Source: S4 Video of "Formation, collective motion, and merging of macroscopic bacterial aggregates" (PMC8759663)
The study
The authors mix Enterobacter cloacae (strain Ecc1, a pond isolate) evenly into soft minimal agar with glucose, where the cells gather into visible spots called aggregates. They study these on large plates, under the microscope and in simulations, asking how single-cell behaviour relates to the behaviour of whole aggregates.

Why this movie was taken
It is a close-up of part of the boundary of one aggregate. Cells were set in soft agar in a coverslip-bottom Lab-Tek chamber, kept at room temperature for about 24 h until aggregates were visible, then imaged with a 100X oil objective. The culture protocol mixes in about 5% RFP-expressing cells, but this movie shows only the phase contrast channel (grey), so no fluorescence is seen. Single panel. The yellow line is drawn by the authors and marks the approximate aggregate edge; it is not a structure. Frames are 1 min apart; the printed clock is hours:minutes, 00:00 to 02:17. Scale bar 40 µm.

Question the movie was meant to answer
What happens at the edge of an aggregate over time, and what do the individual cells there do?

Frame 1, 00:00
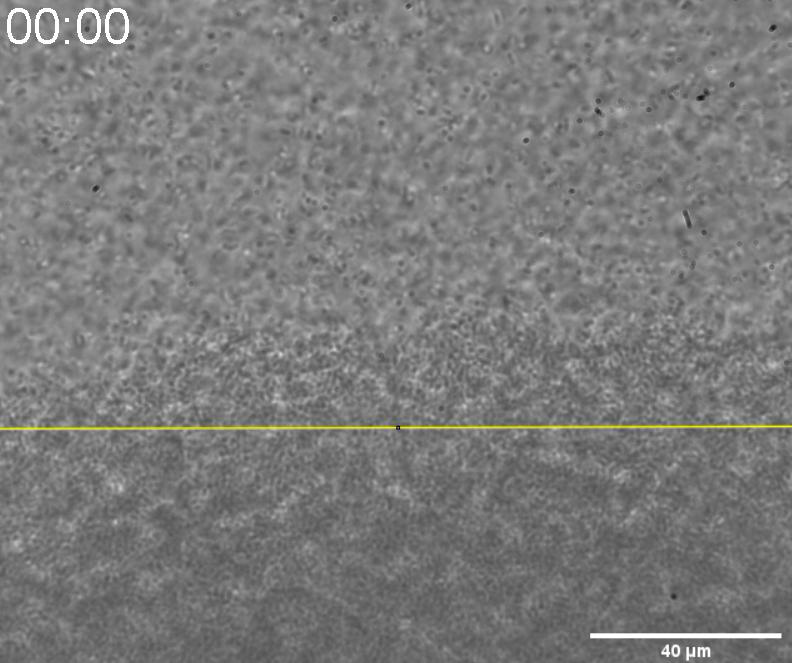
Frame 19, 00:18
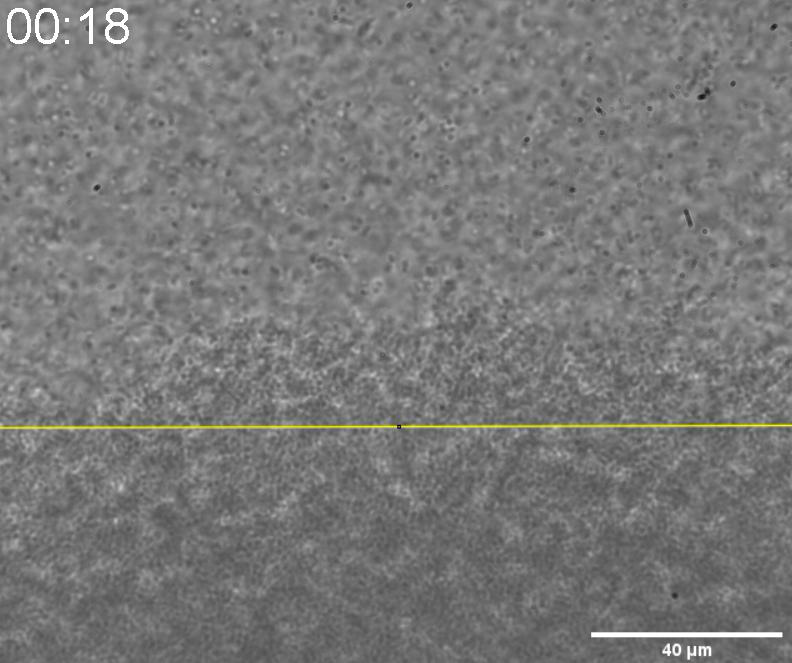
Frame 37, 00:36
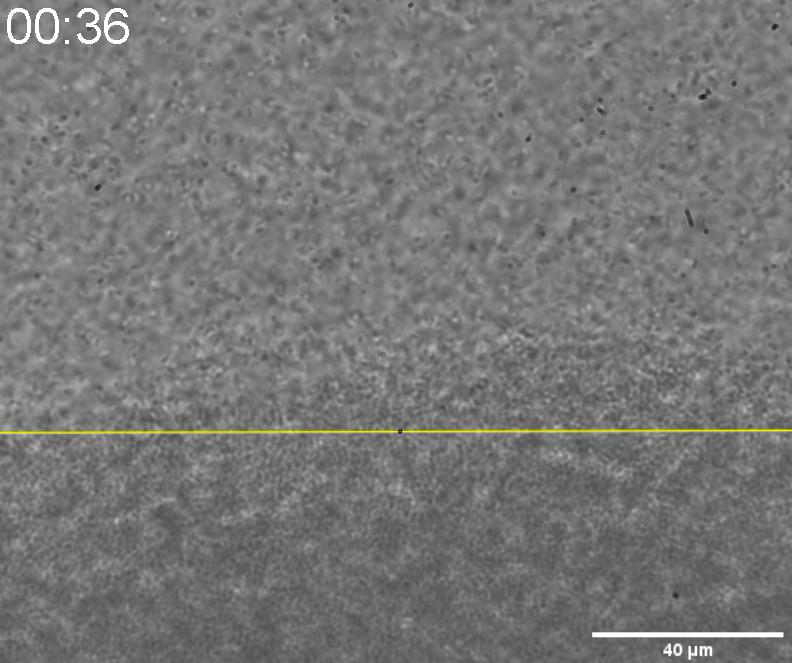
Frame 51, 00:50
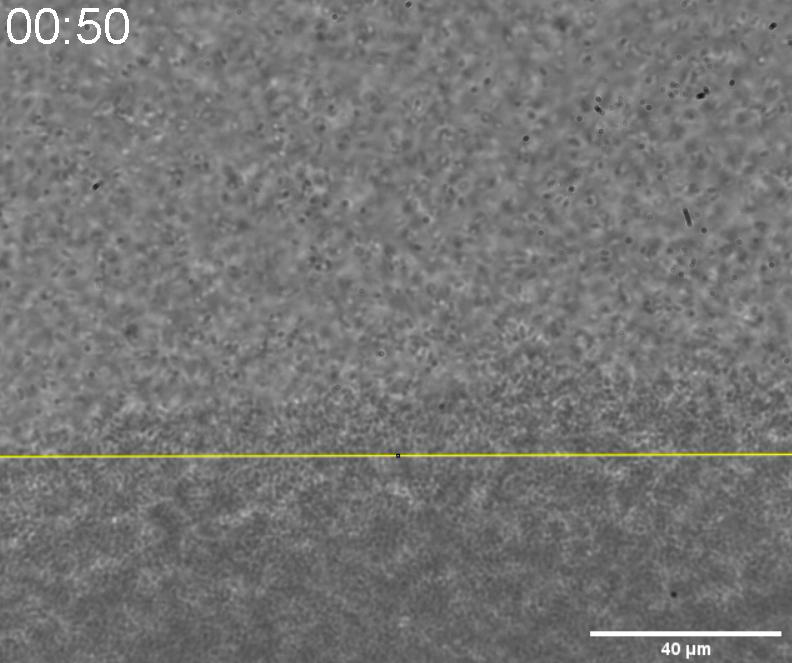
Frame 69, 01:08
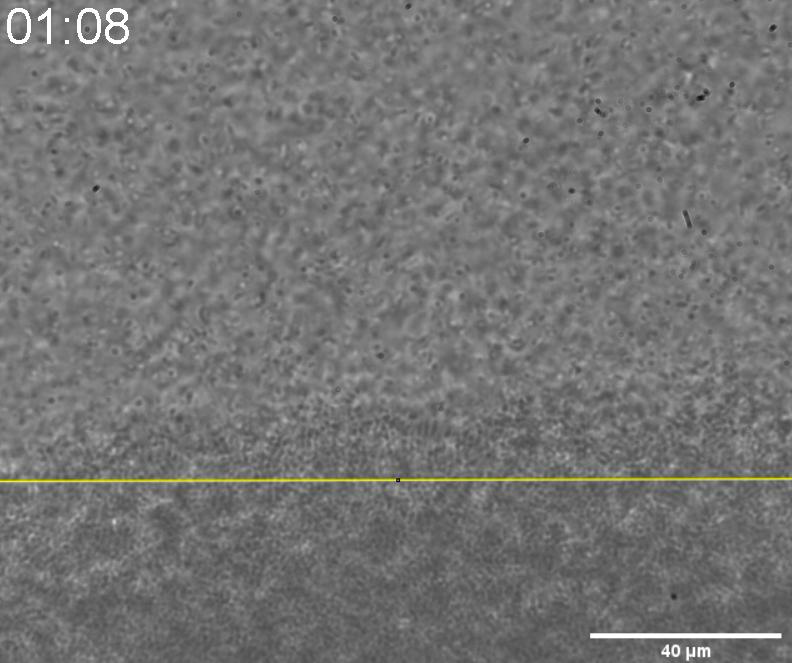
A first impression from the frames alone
The aggregate retreats by turning fixed cells into mobile ones at its rim, while the interior stays locked. The frames show the margin and the authors' line both receding about 22 µm. Interior cell-scale grain and coarse patches stay in place relative to stuck cells, and cells outside are rearranged every minute. A classical chemotactic cluster is usually pictured as a crowd of swimmers in dynamic exchange. Here the edge looks like a conversion front between an immobile and a mobile population. Inference: if the opposite rim gains fixed cells, the aggregate could move by treadmilling without any packed cell travelling. If not, it is simply dissolving from this side.

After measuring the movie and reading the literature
Bacterial cluster edge recedes by releasing fixed cells
At one receding cluster edge, packed bacteria that had been holding still gave way layer by layer to rearranging ones while the packed interior did not travel with the edge, which is what the authors themselves reported for this movie.

The first reader proposed that the aggregate retreats not by packed cells travelling but by fixed cells becoming mobile at the rim. For this one edge the pixels support the description; the source paper already states it.

First the limits. No movie opened shows both rims of one aggregate, so treadmilling and simple shrinkage cannot be told apart here. One frame per minute cannot show a cell resuming swimming. And the long-lived interior of S4 does not repeat in S3: deep in that aggregate 101 of 102 bright spots are refound after a minute but only 61 of 102 after ten. Focus change or real turnover could explain that.

In S4, packed grain correlates 0.93-0.94 from one minute to the next; outside, about 0.1-0.35. The step moves inward. Located without the authors' line, it travels about 23 µm in 137 min, matching the line's 22 µm, although the hand-placed line stands still for 33 min. In 308 non-overlapping tiles, 54 of 202 first classed fixed became mobile and none returned. With looser criteria returns appear (82:14, 129:57; single frames at one threshold, 600:529, mostly flicker), so net conversion is firm but strict one-wayness is not. Interior grain persists at 0.88-0.89 for an hour.

The reader's 'stuck cells' are specks on the optics, at the same positions in S3 and jittering with the scale bar. They cannot show that the specimen is still. The comparison of rim with interior grain, 23 against 0.5 µm, does not need them. The interior also decorrelates after about 80 min, simultaneously at all depths, as focus or stage drift would cause; 'locked' therefore holds for about 80 min.

S3, an advancing edge in a different field, shows the reverse conversion: fixed territory advances about 63 µm in 79 min, overlapping-tile events running 562 to 87, while packed spots do not advance. That is what treadmilling needs at the other side, without proving it for one aggregate.

The paper says that cells join and lose motility at the leading side (S3 Video), and regain motility and leave at the trailing edge (S4 Video); an appendix repeats that edge cells leave. Fig 4 plots the advancing case and still interior cells for 10 s. Related motile-immotile interfaces are known in irradiated Serratia swarms and oxygen-limited E. coli droplets.

A possible remainder, rim-limited release against the model's random 33-min revival, rests on one field and is weakened by S3. Overall: real and ordinary for this paper, with cause and self-revival untested.

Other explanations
1. Net dissolution or shrinkage from this side: not excluded in S4 (about 0.3); the test needs both rims of one aggregate, and no microscope movie opened has it.
2. Passive erosion of non-motile cells by neighbouring swimmers, as in UV-paralysed Serratia swarms (PMC6299137): about 0.25. For: a rim 16-17 µm wide. Against: there erosion takes about a minute, here 10 µm/h; no flow is resolvable at 1-min frames, so not decisive.
3. Oxygen or attractant threshold contour moving inward (like PMC12541401): compatible with the main reading; untested, about 0.5 as cause.
4. Random revival throughout the core (authors' model): no visible turnover in S4 for 60 min, but caged revived cells would look the same, and S3 spots do disappear over 10-14 min, which may be turnover or focus.
5. Stage drift: rejected for the rim, which moves relative to interior grain.
6. Focus drift: does not explain the step sweeping through y; accepted as likely for late interior decorrelation.
7. Video compression freezing the interior: disfavoured since outside grain in the same file refreshes each frame and the step moves; the raw file was not available.

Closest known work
Nearest: PMC8759663 (source, opened): same claim, same movie; only our quantification of the mobility step and grain persistence is left as additional, and it is not a new finding.
PMC6299137 (opened at passages): inward-eroding motile-immotile interface in a Serratia swarm; differs in UV-paralysed cells, swarm flows, and minutes rather than hours.
PMC12541401 (opened at passages): immotile core and motile shell in E. coli droplets set by oxygen, the core can shrink; differs in confinement and in having no migrating aggregate.
PMC6448878, PMC6098138, PMC6877613: search results only, not opened.

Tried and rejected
337:0 as an independent count: replaced, the tiles overlapped. Absolute one-way conversion: narrowed, returns appear when smoothing or the threshold gap is removed. Hour-long locked interior as general: narrowed, S3 does not show it; my earlier dismissal of the S3 decay as 'near the rim' was wrong, as it also occurs deeper than 60 px. Outward interior creep of about 0.5 µm: not biology on this evidence, the reference is optical specks. Interior turnover from the fall after 80 min: synchronous at all depths. Yellow line as measurement: hand-placed. Frames 34-35 of S3: a correlation spike and a small frame difference (0.90 against 2.2-2.5), a near-duplicate frame.

